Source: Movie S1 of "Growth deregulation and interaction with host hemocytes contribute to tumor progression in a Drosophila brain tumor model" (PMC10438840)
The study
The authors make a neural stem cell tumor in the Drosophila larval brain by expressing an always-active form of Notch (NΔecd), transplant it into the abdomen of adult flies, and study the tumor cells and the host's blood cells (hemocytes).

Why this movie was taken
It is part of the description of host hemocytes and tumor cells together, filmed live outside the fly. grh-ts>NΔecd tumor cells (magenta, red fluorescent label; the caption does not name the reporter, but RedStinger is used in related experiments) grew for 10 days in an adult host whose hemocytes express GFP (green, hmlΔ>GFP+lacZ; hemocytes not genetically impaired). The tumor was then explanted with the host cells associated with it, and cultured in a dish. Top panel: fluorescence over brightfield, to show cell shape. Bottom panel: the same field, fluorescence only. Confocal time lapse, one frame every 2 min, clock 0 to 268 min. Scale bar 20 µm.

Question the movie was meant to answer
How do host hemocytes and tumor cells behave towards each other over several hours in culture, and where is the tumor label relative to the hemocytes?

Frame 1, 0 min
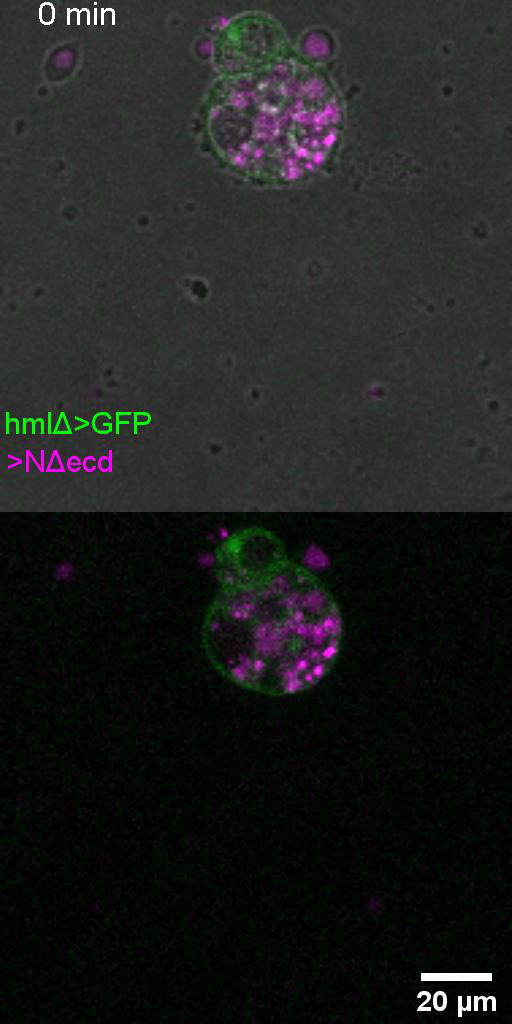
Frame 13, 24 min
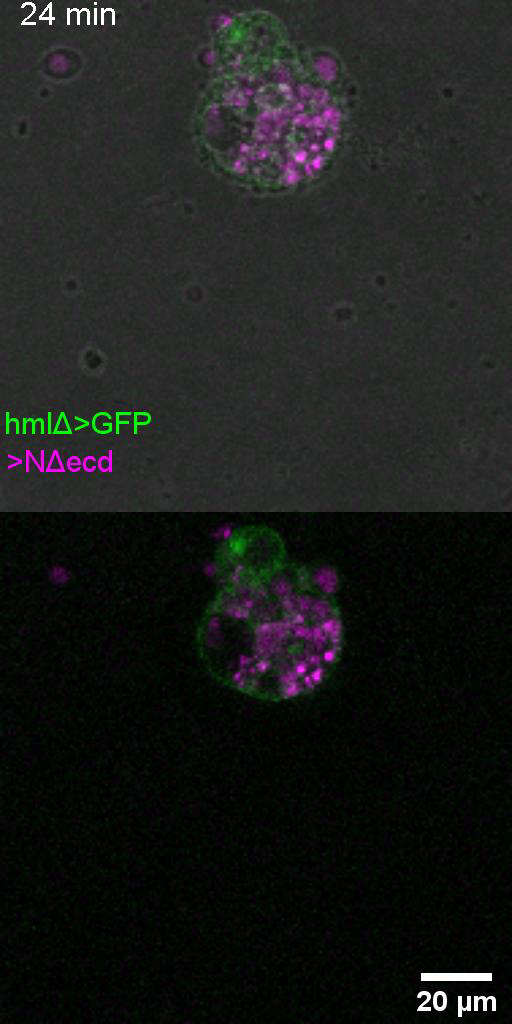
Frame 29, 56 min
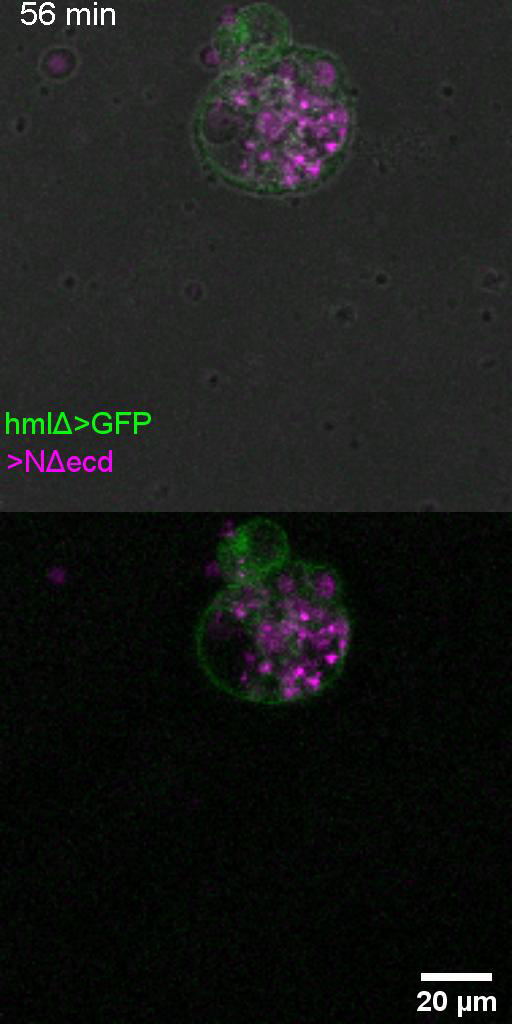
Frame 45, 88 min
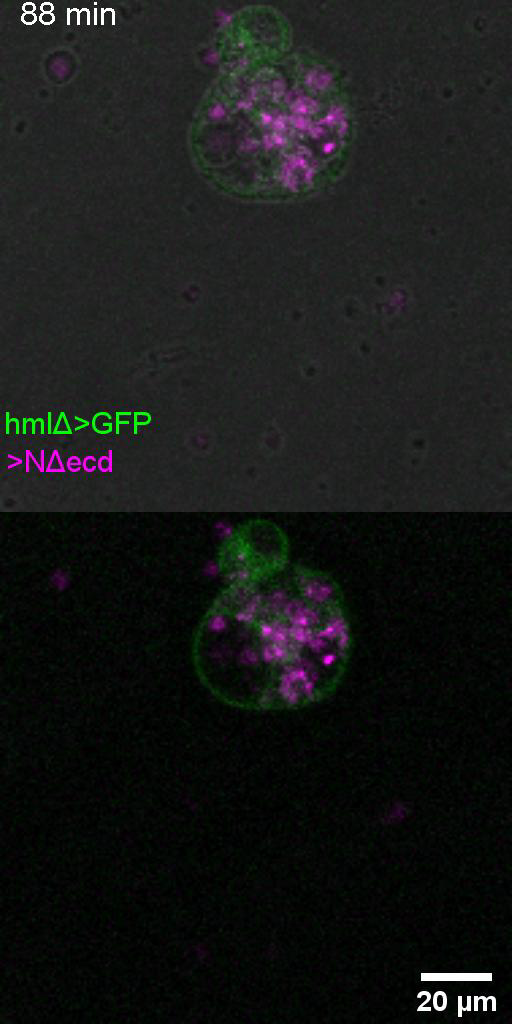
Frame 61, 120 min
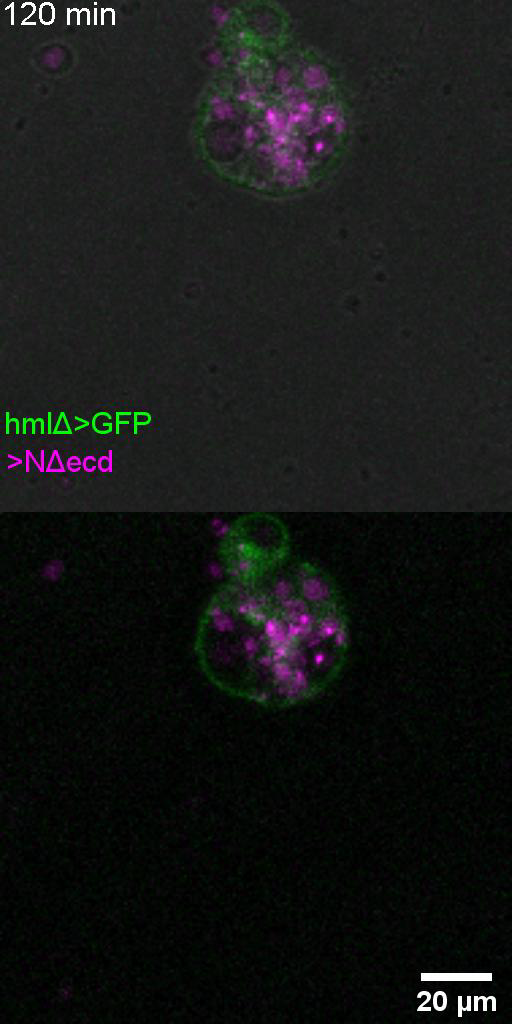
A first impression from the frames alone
Cell-sized tumor body becomes enclosed during the movie, as host cytoplasm rises around it. Seen: the tumor-labelled body starts outside the outline. GFP-positive cytoplasm rises on its inner side from about 14 min, a faint outer border appears by 24 min and a clear rim by about 30 min, and by 56 min the body lies inside a smoothed outline. The body does not visibly sink into the cell; the shoulder grows up to and past it. Inference: this is active uptake taking about half an hour by an already loaded phagocyte, with a broad advancing lobe instead of thin arms. It is the only direct evidence here that label enters hemocytes by engulfment in culture. Closure cannot be proven in one plane.

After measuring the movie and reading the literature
Fly blood cell swallows a tumor body
In this movie one tumor-labelled body, already touching a fly blood cell packed with tumor material, is drawn in and surrounded over roughly half an hour; it is the same event the authors mark with arrows in their Figure 5E.

What cannot be tested comes first: with one optical plane and no outside dye, neither final sealing nor whether the target was alive can be shown. This is one event in one cell, and the authors already present it.

A round red body about 7 µm across begins beside a large hemocyte already packed with tumor material. A faint green bridge links them from the first frames, so contact predates filming. Hemocyte GFP borders 4-5 of 12 sectors around the body in the first 10 min and all 12 first at 26 min, then at least 11 in 47 of 47 frames to 118 min. A free red body scores 0 and a body stuck to the neighbouring hemocyte never exceeds 6, though both are smaller. Timing depends on the threshold, 20-36 min over a reasonable range, and at the strictest setting the ring is complete in only 5 of 47 later frames. The outer layer is therefore thin, and an unsealed cup keeps about 0.2 probability.

The first reader said the body does not sink. It does: its distance from the cell centre falls from 23.0 to 17.1 µm while the radius grows by about 2 µm. One result went against a simple version of this. The attached control body also jumped about 3 µm inward in frames 5-8, so I exclude that step; afterwards the control holds steady and the target keeps moving in. Nor does green rise on the inner side at 14 min; that is cortex present from the start, and the rise is on the flanks and outside.

Ordinary phagocytosis, drawing in while closing over, explains this best (about 0.92). Active force and receptor are inferred, not seen. Elsewhere, 2 of 3 attached bodies followed were enclosed: one in Movie S2 and one in Movie S3, by 30-36 min; a third, on a NimC1-depleted cell, stayed partly embedded. So this is not the paper's only evidence of uptake in culture.

Figure 5E prints this body at five times with arrows, described as a tumor cell being engulfed, and the text cites Movie S1 for it. Figures 7, S5 and S7 show or count related encounters. Broad envelopment by fly macrophages is known (PMC7262594), and sinking and cups coexist in mouse macrophages (PMC7948798). Only the kinetics of a single event are left as new, so I score it low.

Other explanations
1. Overlap (body above or below the cell): single plane is for it; constant size, a ring around a green-poor centre and the merged brightfield outline are against. About 0.05.
2. Deep open cup not sealed by 56 min: for, no closure test and thin outer sectors at strict thresholds; against, at least 11 of 12 sectors in 47/47 later frames at threshold 20. About 0.2; still phagocytosis under way.
3. Passive wrapping as the cell swells: for, radius grows 1.6-2.2 µm; against, centre distance falls 5.9 µm and the attached control (on the smaller neighbour, so imperfect) is not wrapped. About 0.05.
4. Shared displacement or flow: for, the attached body jumps too in frames 5-8; against, it then holds at 23.8-24.8 µm while the target goes from 23.0 to 17.1. Explains at most the early jump; about 0.02 as the whole cause.
5. Red bleed-through or compression halo: free body gives 0 of 12 at threshold 20 and above, up to 7 at threshold 12. Below 0.01 at the threshold used.
6. Lobe-only advance without sinking (first reader's detail): contradicted by the inward motion. About 0.03.

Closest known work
Nearest: PMC10438840 (source, opened): same cell, same event, same conclusion. Left as new: only the kinetics of one event.
PMC7262594 (opened, passages): Drosophila embryonic macrophages engulf corpses with broad lamellipodial cups up to about 10 µm, or draw debris in with filopodia; same class of behaviour, differs in embryo, in vivo, dead targets, actin markers.
PMC7948798 (opened, passages): mouse macrophages take in red cells by cups and by partial or complete sinking; same two motions, differs in organism, targets and speed (cups 2-3 min in the abstract).
PMC10546068, PMC12489090: search listings only, not opened; other questions about tumor-associated hemocytes.

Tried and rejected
First script failed on a missing module, redone. Inner-side green: rejected, it samples pre-existing cortex. Shoulder height at 18 counts: jumps 20.0 to 26.2 µm in one frame as the body meets the line, not used. Early jump at frames 5-8 as evidence of sinking: dropped after the attached body was found to move too. My earlier single figure of 26 min for closure: replaced by 20-36 min after the threshold sweep. Saturation: 0.1% or less of red pixels. Neighbouring hemocyte's centroid moves about 5.5 px (1.5 µm) by frame 35, upward, opposite to the target. 'Only direct evidence' was taken as limited to this movie; other movies and figures show uptake in culture.

